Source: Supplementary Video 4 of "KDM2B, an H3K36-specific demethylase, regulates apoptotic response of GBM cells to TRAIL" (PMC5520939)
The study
The authors use short-hairpin RNAs (shRNAs) to knock down chromatin-modifying enzymes in human glioblastoma cells, and test how this affects the cells' response to TRAIL, a death-receptor ligand. One of the enzymes is KDM2B, an H3K36-specific histone demethylase.

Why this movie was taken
It is one of four matched live-cell movies (control shRNA or KDM2B shRNA, each with control medium or TRAIL). This one shows U87MG cells carrying KDM2B shRNA, with TRAIL (100 ng/ml) added at t=0. Single panel, transmitted light, grey scale, no fluorescent marker; Olympus Xcellence Pro inverted microscope, 10x air objective, 37 °C, 5% CO2. Images were acquired every minute for 23 hours according to the supplement (the methods say 24 h). The file has 1098 frames. No clock is visible; the scale bar at lower right is hard to read at this size.

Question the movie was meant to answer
What happens to the shape and behaviour of individual cells after TRAIL is added, and when?

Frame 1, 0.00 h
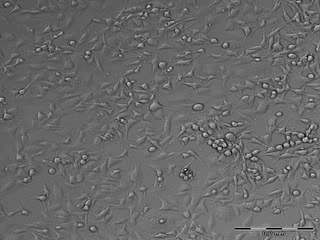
These human glioblastoma cells crawl on the dish by pulling on matrix adhesions through actin and myosin, so their spread shape is a readout of intact adhesion and cytoskeleton. TRAIL has just been added. In other work, it clusters the death receptors DR4 and DR5, which recruit FADD and activate caspase-8; caspase-3 then follows, directly or through Bid and mitochondria. Caspases cleave adhesion and cytoskeletal proteins and activate ROCK1, so a dying cell rounds, blebs and shrinks. KDM2B removes methyl groups from H3K36, and its knockdown could shift expression of genes that set the threshold for this cascade. The movie tests how these cells respond, and when.

At this moment most cells are still attached and healthy-looking: flat, spindle-shaped or polygonal, with long thin processes touching neighbours. A minority are already round and refractile, singly, in rows and in tight clumps, and one small clump looks granular, possibly dead cells. TRAIL has had no time to cause this, so it is a baseline: probably a mix of dividing cells, weakly attached cells piled on others, and some background death from culture or knockdown. Without a marker, rounding alone cannot separate mitosis from apoptosis; respreading as two daughters, or blebbing and shrinkage, would.

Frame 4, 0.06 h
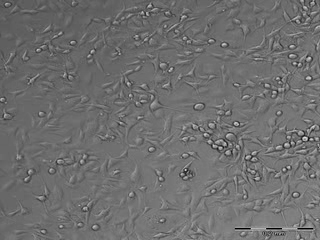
The culture is still mostly attached and motile, but single cells are losing their spread shape, so any response is patchy rather than a wave. A spindle cell in the gap between the two large clumps pulls in and becomes a refractile ball beside its still-extended neighbour. Near the opposite edge of the field a triangular cell rounds up, and the cell with the long process draws its body along it as the process shortens. Probably adhesions are being released while actomyosin contracts, as happens in mitotic entry, migration and early apoptosis alike.

Some partly rounded cells near the bottom have flattened again, which speaks against all rounding being death. I see no clear blebbing or fragmentation. In other work TRAIL usually takes tens of minutes or more to drive caspase rounding, so these minutes are early for it. However, shifts of about a cell body seem fast for glioma cells, so more time may have passed than the label says.

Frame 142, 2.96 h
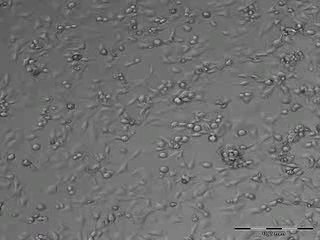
The culture has moved from scattered rounding to its first apoptosis-like groups, while most cells are still spread. For about the first hour most cells stay flat and crawl. By 1.5 to 2 h more have pulled in their processes, and the cells of the large clump draw into a compact cluster of smooth balls. From about 2.6 h that clump and the neighbouring row become knobbly and granular at their edges, as do small groups across the field. Smooth rounding followed by a lumpy outline, with no respreading in these groups, fits caspase-driven adhesion loss and then ROCK1-driven blebbing better than mitosis, though no marker reports caspase activity.

Death, if this is death, is asynchronous. In other cell lines given TRAIL with cycloheximide, the mitochondrial step of apoptosis ranges from 40 min to 8 to 12 h between cells, reflecting differing levels of death-pathway proteins (PMC4461398).

At 3 h the matched control-shRNA cells with TRAIL show few such groups, and KDM2B-knockdown cells in control medium are still spread, so knockdown probably brings the TRAIL response forward, although each condition is a single field.

The granular clump seen at baseline sheds its small bodies by about 0.4 h, leaving three or four smooth cells, so it was probably not all dead.

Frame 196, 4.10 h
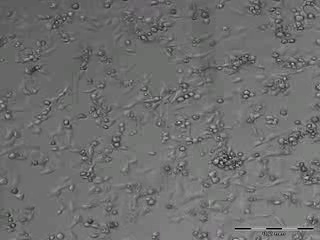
The culture keeps losing adherent cells, and some rounded cells become smaller and rougher, but a motile fraction persists. At 3.15 to 3.35 h the large clump still holds smooth, whole cells. Large, smooth balls beside it at about 3 h give way to smaller, knobbly bodies by 3.9 to 4.1 h. This fits apoptotic volume loss, in which K+ and water leave and blebs form, although division could also yield smaller round cells.

The clump itself goes from a few large balls to many small ones, probably by a mix of recruitment, shrinkage and fragmentation. Other cells gather into tight groups, and a bare patch opens in the upper centre where spindle cells had been. Cell-free dish grows from about 15% to 20% of the field in this hour, so spread cells are being lost overall, though compression may hide some faint flat ones.

From 3.3 h, thin cells stretch long processes between the clump and the neighbouring row, so their adhesions and cytoskeleton still work; these cells may be resistant or simply slower.

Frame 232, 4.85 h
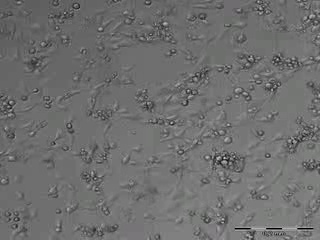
The culture is condensing into separate cell clusters as bare dish spreads between them. Loosely arranged cells near the centre gather into tight knots by 4.6 to 4.85 h, and the row beside the large clump compacts. Dying cells losing focal adhesions would do this, with cell-cell adhesion and contraction winning over matrix adhesion. U87MG cells also clump in the matched control-medium movies, but there the clumps stay linked by well-spread cells, so the loss of spread cells, more than the clustering, is the likely TRAIL effect.

Spindle cells next to the large clump are still fanned out with processes at 4.5 to 4.7 h, then give way to fewer extended cells and some large, smooth balls by 4.85 h. This suggests that cells are still entering rounding, hours after the first ones. Thin spread cells persist elsewhere, so the response remains asynchronous.

The long connection from the clump toward the row persists to about 4.4 h and is gone by 4.6 h. A round body that had lain along it since 3.9 h remains, so the process has retracted or broken, but the fate of the cell that made it is unclear.

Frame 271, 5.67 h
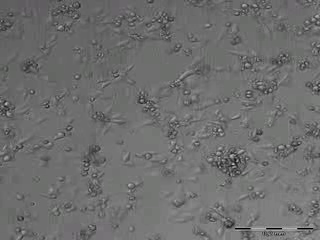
The spread-cell layer is now breaking up: the area covered by cells is falling steadily, from about 4 h, and bare dish reaches about a quarter of the field by 5.67 h. Progressive loss of matrix adhesion would cause this. The matched control-shRNA culture with TRAIL shows knobbly clusters by this time too, but keeps almost all of its covered area.

The large clump broadens from about 5.1 h and by 5.67 h is a bigger, rounder mass of many small bodies, having apparently taken in cells at its lower edge. Recruitment would explain this, though blebbing could add small bodies.

The knot of round cells in the upper centre turns hazy and granular from about 5.25 h, while a spindle cell already stretched beside it at 5.1 h stays extended through 5.6 h. So rounded and anchored cells sit side by side, and the round ones need not have respread.

A large smooth ball right of centre persists until about 5.35 h, is lobed by 5.42 h and becomes two stacked bodies by 5.6 h. This fits cytokinesis, but large blebs or a second cell could look similar. The balls above the clump become knobbly by 5.67 h, closer to blebbing.

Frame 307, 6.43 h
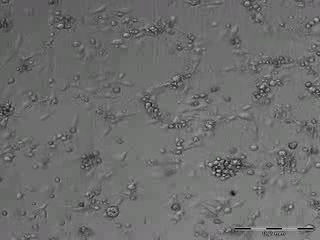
The culture now shows two fates side by side: some clusters stay whole, while small groups seem to break down. The large clump, a ragged mass at 5.67 h, tightens and resolves by about 6.05 h into distinct smooth balls that persist to 6.43 h, so its cells appear mostly intact and still cohere. To its right, a row of cells becomes a grainy, spiky patch from about 6 h beside a ball that stays smooth. Below and to the right of the clump, a few smooth balls turn knobbly by about 6.3 h. This fits asynchronous apoptotic blebbing and fragmentation, though poor resolution could mimic grain.

At lower left, a broad, granular, flat cell draws in from about 5.9 h and is a sharp-edged sphere about twice the usual width by 6.2 h, with dark inclusions. It is probably a giant polyploid cell rounding up, or one swelling necrotically.

In the centre, spindle cells and balls link into curved strands, and the spindle cells among them are good evidence of remaining adhesion. Meanwhile bare dish keeps expanding between the clusters.

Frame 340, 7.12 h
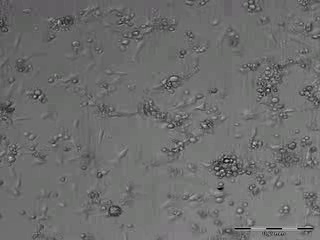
The culture keeps sorting into clusters while individual cells still enter rounding and covered area still falls, so the response remains asynchronous at 7 h. Below the large clump, elongated cells that still held processes at 6.66 h give way to stacked round bodies by 6.89 h. Above and to the clump's right, a smooth ball turns knobbly by 6.76 h and becomes a small group of lobes by 7.12 h. That order fits ROCK1-driven blebbing, although division or neighbours joining could contribute. The neighbouring patch stays grainy and does not respread, which is compatible with death, but its bodies are too poorly resolved to count as evidence for it.

Cluster shapes keep shifting elsewhere. The upper-right strand and group merge into one broad mass by 6.9 h, whereas the curved central strand breaks and a compact clump at lower left thins to a blur, its cells having dispersed, detached or disintegrated. The large clump still holds smooth, whole cells, and spindle cells persist.

The giant cell becomes darker and rougher but neither divides nor bursts, leaving its fate open.

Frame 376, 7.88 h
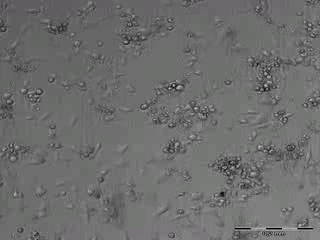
The giant cell reaches a turning point. It stays a rough, dark-rimmed sphere until about 7.6 h, then loses its sharp rim within minutes, and by 7.75 to 7.9 h only a diffuse, smeared patch remains where it sat. Membrane rupture (necrosis, or secondary necrosis after apoptosis) would cause this loss of refractility. However, this cell was broad and granular before it rounded, so it may instead be respreading, perhaps after a failed division. It could also have lifted off the dish and out of focus, as a rounded cell with few anchors easily does. No daughters are visible, and a later return to a sphere would rule out lysis.

The large clump extends a lobe toward its lower right, where round cells from 7.37 h onward join into one mass, and smooth balls persist in it. The patch beside the clump contracts, with discrete round bodies next to it from 7.5 h. A few spindle cells above the clump lengthen and align, so some cells still adhere and pull.

By now about a third of the field is bare dish, against about an eighth at 2 h, so most of the loss of spread cells has already happened.

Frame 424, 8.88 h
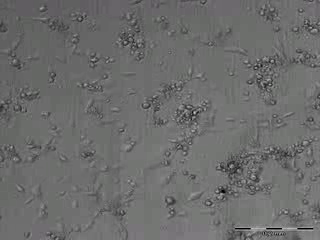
The loss of spread cells levels off this hour: covered area, which had fallen steadily since about 4 h, hardly changes from 8 to 9 h, so the first, fastest phase of the response is over and there is no fresh surge of rounding. What remains is mostly clusters and strands of round bodies, with scattered spindle cells.

The row beside the large clump, separate until about 8.4 h, links to it from 8.55 h and forms one continuous strand by 8.88 h. Meanwhile the clump thins in its middle, leaving gaps between its older part and lower lobe. Cell-cell adhesion plus actomyosin traction on the remaining matrix anchors would explain both, but loosely attached round cells could also drift into contact. The loose central group likewise contracts into a tight clump by 8.38 h and stays so, while its neighbours stretch into a curved strand.

Aligned spindle cells persist above the large clump almost nine hours after TRAIL, so some cells are slow or resistant. The giant cell has not re-formed its sphere; a granular group with thin strands now occupies that area, compatible with respreading but possibly made by neighbours, so lysis and detachment remain open.

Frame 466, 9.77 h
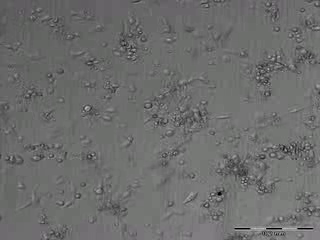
Links between the cell clusters prove short-lived, while the overall extent of spread cells stays low and steady. The strand joining the large clump to the neighbouring row holds until about 9.2 h and is broken by 9.33 h. The row then recoils into a compact knot and lengthens again by 9.77 h. A failing cell-cell junction or matrix anchor under actomyosin pull would explain this recoil, and a dying link cell could be the weak point, though I see none fragment.

The tight central clump loosens from 9.33 h, and by 9.77 h its large balls have given way to a broad patch of smaller, partly elongated bodies. Dispersal or partial respreading fits the elongated shapes; blebbing could add some of the small ones, and smearing blurs their outlines. The large clump's older part turns grainy and indistinct from 9.47 h, which at this resolution is weak evidence of death.

Spindle cells still persist nearly ten hours after TRAIL, while one cell left of centre stands out as a bright ball at 9.77 h, either mitotic or dying.

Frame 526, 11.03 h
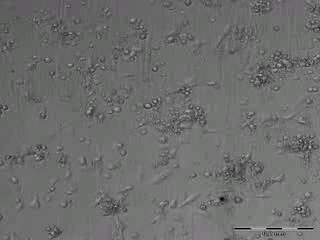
Clusters keep loosening and compacting without any gain in spread cells, so eleven hours after TRAIL the culture is rearranging rather than recovering. Contractile survivors inside the clusters would explain this, but loosely attached or dead cells can also be carried together, so only the stretched cells show that some cytoskeletons still work.

The central patch, loose and partly elongated at 9.77 h, draws into a band by 10.2 to 10.4 h and a tight mass of distinct balls by 10.8 h; small grains appear at its edge at 11.03 h, either blebs or small whole cells. The large clump sheds its lower lobe, which separates by about 10.2 h and stretches into its own strand. The neighbouring row meanwhile pulls in its tail of balls.

A smooth ball, apparently the same cell, moves more than two of its own widths toward the group below the large clump between 10.4 and 11 h without lobing or putting out processes. It is probably loose on the dish and drifting. Nearby, a spindle cell stays stretched throughout, slow or resistant. The bright ball left of centre gives way to a knobbly group by 9.98 h, with division and blebbing unresolved.

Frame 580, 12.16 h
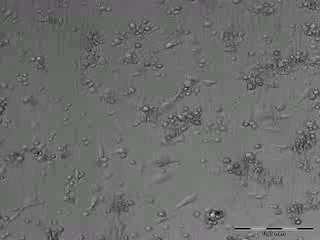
Twelve hours in, clusters are still rearranging, some of it clearly by passive movement, and I see no synchronous wave of death. A dark-rimmed, smooth ball appears abruptly near the large clump at about 11.35 h, glides to it with no visible process by about 11.8 h and stays whole, so rounded cells here can be loose and drift into clusters.

The central mass divides: its looser side draws away by about 11.6 h as a knot with thin processes and one large smooth ball, while the rest compacts. Cells above it stretch a long strand diagonally, consistent with live matrix anchors under actomyosin tension. The large clump thins into separate bodies, and its detached lower strand loses its extended tip cell, becoming a short knobbly group from 11.6 h. That tip cell probably released its adhesions; whether it is dying is unclear. The neighbouring row holds out a process from 11.4 h.

Below, a loose row of cells around an opaque body, probably settled debris, becomes a compact, highly refractile cluster between 11.7 and 11.85 h and shifts by about a cell width. It has probably peeled off the dish and balled up. The spindle cell beside it remains stretched.

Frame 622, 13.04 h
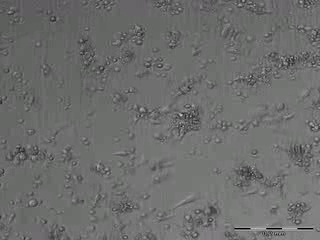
Adherent survivors are still entering rounding at 13 h, so late responses continue. At lower left a long, stretched cell holds its process until 12.46 h, then gives way to a large smooth ball by 12.6 h that persists without visible blebs. It has probably released its adhesions, for mitosis or early apoptosis. An upright spindle cell left of centre likewise gives way to round bodies by 12.6 h.

The large clump, by now without distinct smooth balls, becomes dark and granular while rejoining its lower strand. Compaction or blebbing would fit, and this resolution cannot separate them. The neighbouring row withdraws its process and merges with cells below it, and the central mass's diagonal strand shortens, so anchored extensions are being lost. The spindle cell near the bottom stays stretched.

The refractile cluster around the opaque body loosens from 12.6 h into separate smooth balls, so its balling up was brief and many of its cells look whole.

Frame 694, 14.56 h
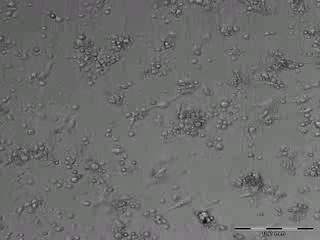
At 14.5 h round bodies dominate the field, but some cells still adhere and stretch. Many of the round bodies now stand alone and keep their places, and movement between successive images is about a quarter below its level in the first ten hours, so the culture is becoming quieter as well as rounder.

The large smooth ball at lower left persists until about 13.8 h, then gives way to several small bodies and, from about 14.1 h, an elongated cell with a process lies there. Daughters, respreading or blebs beside a neighbouring cell could each look like this, and no cleavage is clear.

The upper-right strand stretches and thins at 13.3 to 13.55 h, then breaks by 14.05 h into compact clusters. The row beside the large clump likewise splits into two groups. Weak junctions or anchors have probably failed. Near the central mass, cells instead stretch a long new strand by 14.3 h, the best sign here of live traction, and the upper-left groups fuse.

The cluster around the opaque body compacts from 13.55 h. It flashes intensely refractile for only a few minutes around 14.5 h, so this says little about its cells' fate. The spindle cell beside it stays spread.

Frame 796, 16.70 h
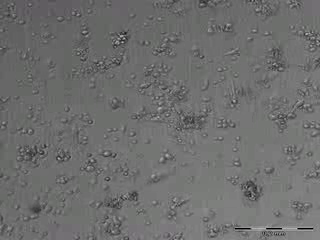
Nearly 17 h after TRAIL the culture is mostly clusters and single round bodies, and movement is down by about a third, but a few anchored cells remain. The long-persistent spindle cell near the bottom keeps its process throughout. From about 15.4 h small round bodies gather on it, giving a knobbly look at 15.63 h, but its elongated shape is still visible at 16.7 h. The added bodies may be neighbours sticking to it or its own blebs; either way it has not let go of the dish, so it is slow or resistant.

The large clump joins the knot at its lower side by 15.27 h, takes an angled shape holding smooth balls, then draws into a compact, dark spheroid by 16.7 h. Cell-cell adhesion overcoming its remaining matrix anchors would explain this, with or without live contraction; death inside cannot be judged.

The upper-left mass thins into an arc and splits, leaving a refractile knot from 14.91 h, while the long central strand breaks by 15.27 h. Round cells gather loosely above the central mass. Long processes right of centre at 16.7 h show that some cells there still adhere. The cluster around the opaque body blurs and disperses after about 15.5 h, so it was probably loose.

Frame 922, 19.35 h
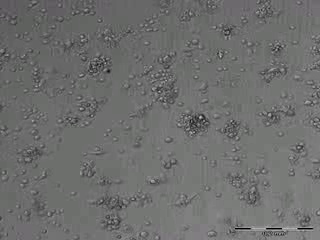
Nineteen hours after TRAIL single round bodies barely move and clusters change slowly, with movement about half its early level, so most of the culture is probably dead or dying. A few cells still act like survivors. The long-lived spindle cell near the bottom shortens at about 17.5 h into a large, lumpy rounded body by 17.6 h, then carries a stretched process again from 18.3 h to 19.35 h. A cell that rounds and re-extends would be neither finally detached nor dead, though a neighbour's process cannot be excluded.

The large clump's dark spheroid loosens from 17.14 h, stretches toward the balls above it by 18.02 h, recompacts by 18.9 h, then elongates again. Matrix anchors forming and failing could cause these reversals, but so could a loose mass shifting on the dish.

The central mass instead consolidates: it loses its side strand by about 17.6 h and becomes a dense, refractile cluster by 18.9 to 19.35 h. The loose cells above it gather into a separate mass, and those beside it form a new knot. The upper-left arc also compacts, with a small, very dark body at its edge from 18.02 h, probably a condensed dead cell or debris.

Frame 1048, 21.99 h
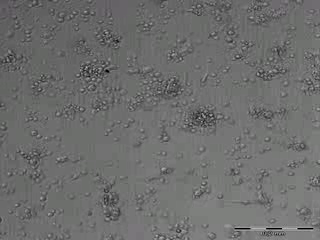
Nearly 22 h after TRAIL, round bodies, single and clustered, fill the field and lie almost still, with only a few anchored cell groups left. At lower right, cells of a loose double group stretch into a flat triangle with straight edges by 20.2 to 20.7 h, and from about 21.5 h one long, thin process extends from it while round cells around it become fewer. Taut edges and a lengthening process suggest intact matrix anchors and actomyosin tension in at least some of its cells; the missing round cells may have migrated, detached or died.

The knot beside the dense central cluster turns hazy at 20.4 h and is gone by 20.5 h. The cluster does not visibly grow, and more single round bodies lie nearby by 20.7 to 20.8 h, so the knot probably came off the dish or fell apart, though partial fusion is possible. Cells this easily shed have little adhesion left. The mass above compacts, then loosens by 21.99 h. Near the bottom, the left strand contracts and joins the balls below it.

An elongated cell group at the lower right of centre holds its shape until about 21.85 h and is a knobbly knot by 21.93 h, perhaps a late rounding, without clear fragmentation. The very dark body stays at its cluster's edge, fitting inert debris.

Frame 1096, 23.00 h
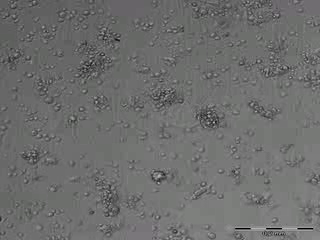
In the last recorded hour nearly every cell is round or in a dense cluster, and movement falls to about a third of its early level, as expected if most cells are dead or dying. Near the bottom centre, a cell or tight group beside a small process becomes a bright ball by 22.16 h and a large, refractile oval by 22.33 h, with small round bodies at its lower edge. By 23 h it is smaller and rougher. Blebbing and shrinkage would fit late apoptosis, but a giant cell in mitosis or several cells balling up could look similar.

The lower-right triangle loses its long process by about 22.2 h and collapses into a compact group from 22.66 h, so its anchors probably failed. The dense central cluster loosens around 22.5 h, then tightens into a ball. The knobbly knot between them elongates again from 22.2 h and stays stretched, so it had not finally rounded and some cells may still adhere 23 h after TRAIL. Whether these few are resistant or slow cannot be told without a viability marker. In the matched control-shRNA culture with TRAIL, by contrast, many cells are still spread and moving at this time.

The very dark body is no longer visible at its cluster's edge, so it was not fixed there.

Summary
Glioblastoma cells stay spread through matrix adhesions and actomyosin. In other work, TRAIL receptors activate caspases that dismantle both, so cells round, bleb and shrink. Here, at 0 h most cells are flat or spindle-shaped, with a minority already round. Most stay spread for about the first hour, more round up by 1.5 to 2 h, and knobbly groups appear from about 2.6 h. The main loss of spread cells runs from about 3 to 8 h: bare dish grows from about an eighth of the field at 2 h to about a quarter at 5.67 h and a third by 8 h, then levels off. Afterwards, remaining cells round one by one (for example around 12.6 h), while clusters join, split and recompact. By 14.56 h spread cells are few. Movement between images then declines, to about half its early level by 19 h and a third in the last hour, leaving nearly still round bodies, dense clusters and only a few elongated cells.

This suggests progressive, asynchronous loss of adhesion, probably with extensive death. Cluster movement alone is not evidence of survival, because loose round cells visibly drift and whole knots come off. Stretched, anchored cells are better evidence: one spindle cell near the bottom keeps its process past 17 h, and after rounding at 17.6 h a process is again present there by 18.3 h.

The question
The movie largely answers this. After TRAIL, individual cells withdraw their processes, round up and often join clusters; some then look knobbly, fitting blebbing. Rounding is evident by 1.5 to 2 h, most spread area is lost between 3 and 8 h, and rounding is nearly complete by 23 h, with late responders throughout. The frames at 0, 5.67, 14.56 and 23 h show this most clearly.

The matched movies support a joint effect of TRAIL and KDM2B knockdown. In control medium, both control and KDM2B-knockdown cultures keep a dense, spread network for 23 h. Control-shRNA cells given TRAIL also form knobbly groups, but later (about 4 to 6 h), hardly lose covered area, and still have many spread, moving cells at 23 h. Knockdown therefore probably sensitises cells to TRAIL, although each condition is a single field of differing density. Exact death times and the fraction killed remain unclear, because there is no death marker, blebbing is barely resolved and cells cannot be followed through clusters.

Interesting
1. Cells round hours apart under the same TRAIL dose, and knockdown seems to shift the whole distribution earlier and leave fewer survivors. In other cells, a threshold in caspase-8 activation separates survivors from dying cells, and c-FLIP and Bcl-2 raise resistance (PMC4461398); KDM2B loss might lower such a barrier, which is a guess. A caspase-8 reporter with nuclear tracking in both shRNA lines, followed by re-challenge of survivors, would test it.

2. Rounded cells gather into dense clusters. Control-medium cultures cluster too, but with spread cells radiating from the clusters, so clustering itself is not the TRAIL response; losing the bridging cells is. Whether inner cells are sheltered from TRAIL is a guess. Viability dyes with confocal sections and cadherin blockade would help, and bead tracking would separate drift from traction.

3. A giant cell rounds up at about 6.2 h and loses its sharp rim just after 7.6 h without visible daughters. It could be a polyploid cell slipping from mitosis and respreading, one undergoing lysis, or one lifting off the dish. I am fairly sure of the shape change, and unsure of its fate. Giant round cells also occur in the control-shRNA movie with TRAIL, so nothing here ties them to KDM2B. Labelled histone plus propidium iodide would distinguish the fates.

